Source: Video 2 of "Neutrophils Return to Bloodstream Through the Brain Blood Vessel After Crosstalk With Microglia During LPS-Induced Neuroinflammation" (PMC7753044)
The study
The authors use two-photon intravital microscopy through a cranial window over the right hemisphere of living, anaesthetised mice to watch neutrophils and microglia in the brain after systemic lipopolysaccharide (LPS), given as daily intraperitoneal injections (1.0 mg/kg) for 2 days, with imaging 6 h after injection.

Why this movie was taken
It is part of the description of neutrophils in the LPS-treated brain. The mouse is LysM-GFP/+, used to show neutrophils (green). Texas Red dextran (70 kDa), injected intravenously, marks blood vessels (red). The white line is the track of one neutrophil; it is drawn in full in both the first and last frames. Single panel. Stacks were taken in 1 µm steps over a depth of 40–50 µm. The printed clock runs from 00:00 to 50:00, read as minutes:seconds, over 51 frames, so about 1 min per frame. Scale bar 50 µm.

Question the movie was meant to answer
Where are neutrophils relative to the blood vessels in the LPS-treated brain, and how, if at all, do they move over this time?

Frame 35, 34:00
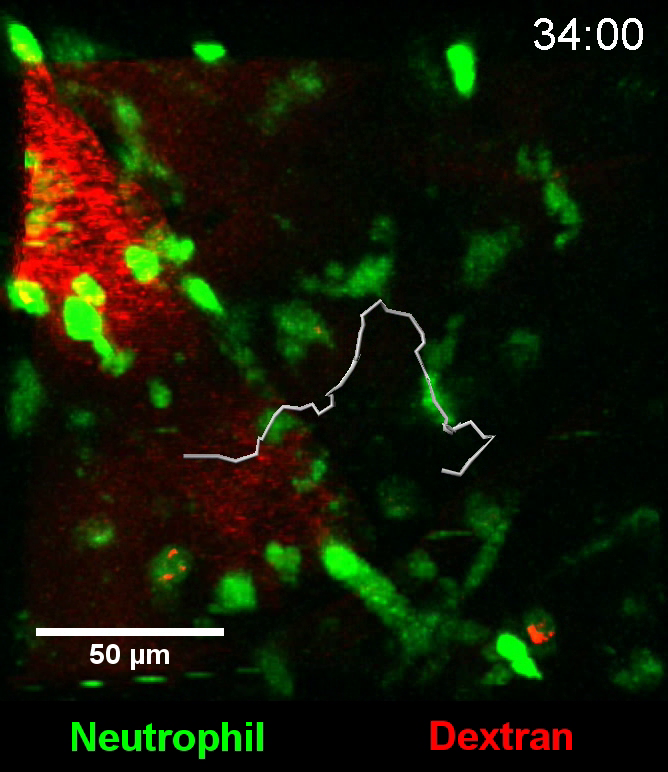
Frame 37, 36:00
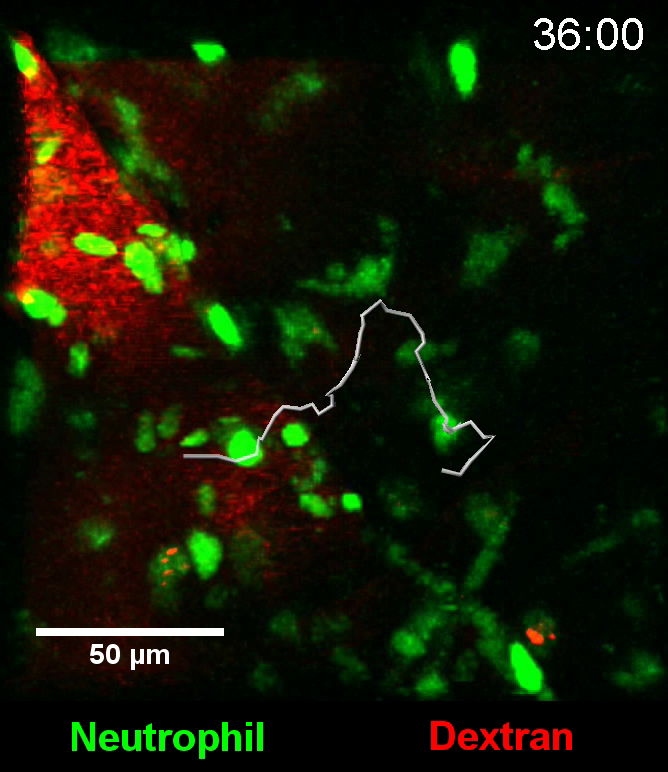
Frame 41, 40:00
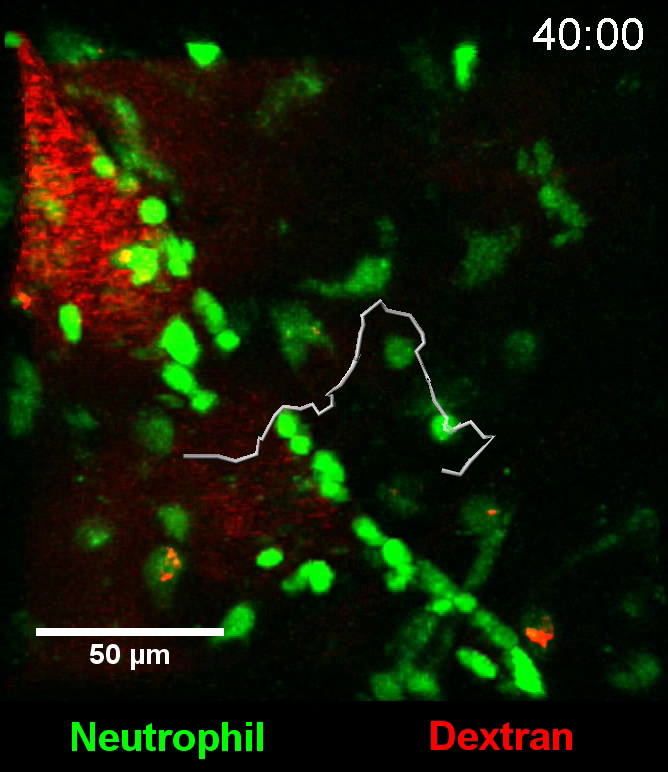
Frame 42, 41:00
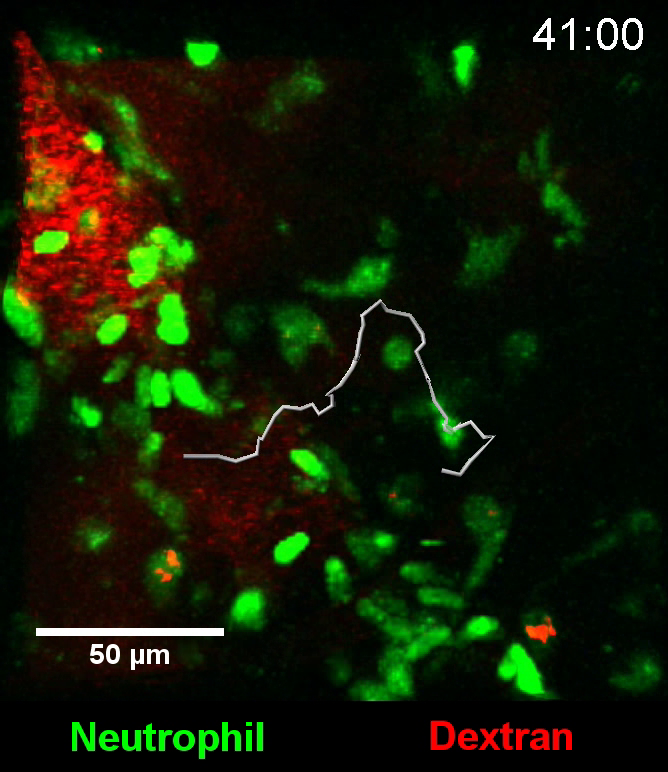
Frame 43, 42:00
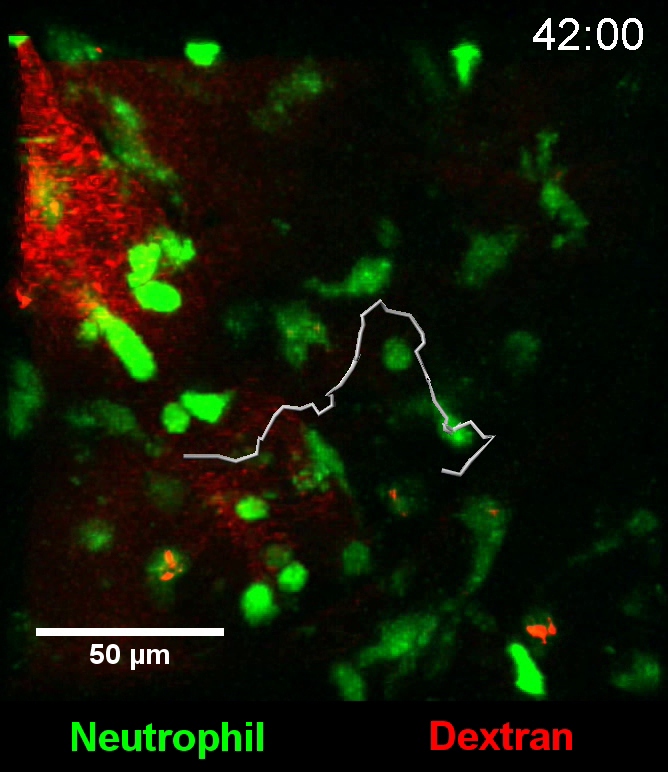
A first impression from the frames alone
Dim, large GFP cells appear to cross the vessel's width in the direction opposite to the tracked neutrophil. Not in the notes. From about 34:00 a dim GFP cell about 10 µm across, near the exit-side wall, lies progressively farther across the vessel (35:00, 37:00, 38:00, 40:00) and is near the opposite wall by 41:00-42:00. That is roughly 40 µm in 8 min. A similar dim cell seems to cross the same way from 44:00 to about 47:00-48:00. Bright cells around them turn over within a minute. Slow movement across the flow axis suggests cells crawling on the wall, or above or below the vessel in the perivascular or meningeal space. These could be monocytes, or deeper neutrophils. Identity between frames is inferred.

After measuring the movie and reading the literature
Two dim immune cells crawl over a brain vessel
In one wide vessel of an inflamed mouse brain, two dim green cells crept slowly, one across and one mainly along it, each carrying a moving dark hole in the dye-filled blood, so they were probably crawling on its inner wall, a known habit of monocytes and neutrophils.

What could not be tested comes first. The movie is a projection, so the depth of the cells is unseen; flow direction cannot be read; and no label separates monocytes from neutrophils. One test also failed to repeat: dim slow cells in Video 8 carry no hole in the dextran, in 11 of 11 cell-frames.

Two dim cells do move. Kymographs show slanted dim streaks amid bright cells that come and go within a minute. Cell A goes from beside the right wall at 34:00 to near the left edge at 42:00, mostly at 6-9 µm/min; cell B runs from 44:00 to 47:00 at 10-11 µm/min. Neither track is matched in 60 shuffles of frame order, and drift is negligible.

The claim of repeated crossing needs narrowing. A travels 36 µm across and 25 µm along the vessel; B travels 13 µm across and 27 µm along. So one of two cells crosses. A fainter third streak is not counted.

The red channel bears on depth. Red falls to 0.44-0.74 of that expected in 12 of 13 cell-frames of A and B, under five measurement settings, whereas 5.5% of empty spots fall below 0.77. At shifted times the same tracks give 0.91-1.03. The simplest reading is a cell displacing plasma in the lumen. But the darkest point lies 3.5-6.7 µm from the green centre in 5 of 13 cell-frames, and a cell above the vessel could shade it. I put luminal crawling at about 65% for these two cells.

Holes are not special to dim cells: 17 of 69 bright cells show one. That argues against dimness by depth alone, but does not name the cell. Low GFP and roughly 10 µm size fit a monocyte; a dim neutrophil is nearly as likely.

In Video 7, slow dim streaks run along the walls of a wide vessel (by eye), so slow movement itself is not peculiar to this movie.

The source paper labels all these cells neutrophils and follows the exiting one. Figures 1, 4 and 5 and Supplementary Figure 1 show nothing of the dim cells.

The behaviour is well known. Nearest is PMC7062284, where monocytes crawl on brain venule walls even in naive mice. A review gives perpendicular and upstream motion for both monocytes and neutrophils and accepts a tracer gap as a sign of luminal position. What is left as new is two cells in one LPS-treated LysM-GFP vessel: a caution about cell labels, not a discovery.

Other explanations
1. Perivascular or meningeal cells above the vessel. For: projection only; Video 8 dim cells lack a hole; hole off-centre in 5 of 13 cell-frames. A cell above could shade the red beneath it. Against: loss of 26-56% of red in 12 of 13 cell-frames. About 30%.
2. Different cells in successive frames. For: bright cells turn over each minute; B has four frames and A's ends are ambiguous. Against: shuffle test and the co-moving hole. About 5% for A, 10% for B.
3. Dim neutrophils, by depth or low expression, rather than monocytes. For: neutrophils crawl the same way; 17 of 69 bright cells also cast holes. Against: a deep cell under brighter dextran should not leave a hole. About 40%.
4. Drift, bleaching or compression. Drift 0.1 px or less; a static dim cell keeps its brightness (60-73). Dextran fades 2-3 fold, which weakens late red ratios. Under 3% for the motion.

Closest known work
Nearest: PMC7062284 (opened, passages): CX3CR1-GFP cells crawl on the luminal wall of brain postcapillary venules in naive mice, sometimes against flow, and increase in infection. Same organ and behaviour; different reporter and stimulus. Left as new: only two dim LysM-GFP cells in an LPS-treated mouse, one crossing the vessel.
PMC5742122 (opened, passages): review; tracer gap, about 12 µm/min, perpendicular and upstream motion in monocytes and neutrophils.
PMC5332504 (opened, passages): CX3CR1-GFP monocytes crawl inside spinal cord vessels, about 20-35% against flow, in immunised mice.
PMC8485030 (abstract only): patrolling monocyte crawling.
PMC7753044 (source, opened): neutrophil exit only.

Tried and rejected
Streak C as a third crossing: no hole in 7 frames and erratic steps. Red bleed-through: extravascular bright cells carry almost no excess red. Hole as a mark of dim cells only: rejected, 17 of 69 bright cells have it. Automatic tracking in Video 8 jumped between cells, replaced by seeded positions. White-tracked neutrophil as a before/after control: 0.48-0.62 at frames 4-6, then 0.81-1.24, but peaks may be from neighbouring bright cells. Flow direction could not be read. Video 3 too coarse for luminal CX3CR1-positive cells.

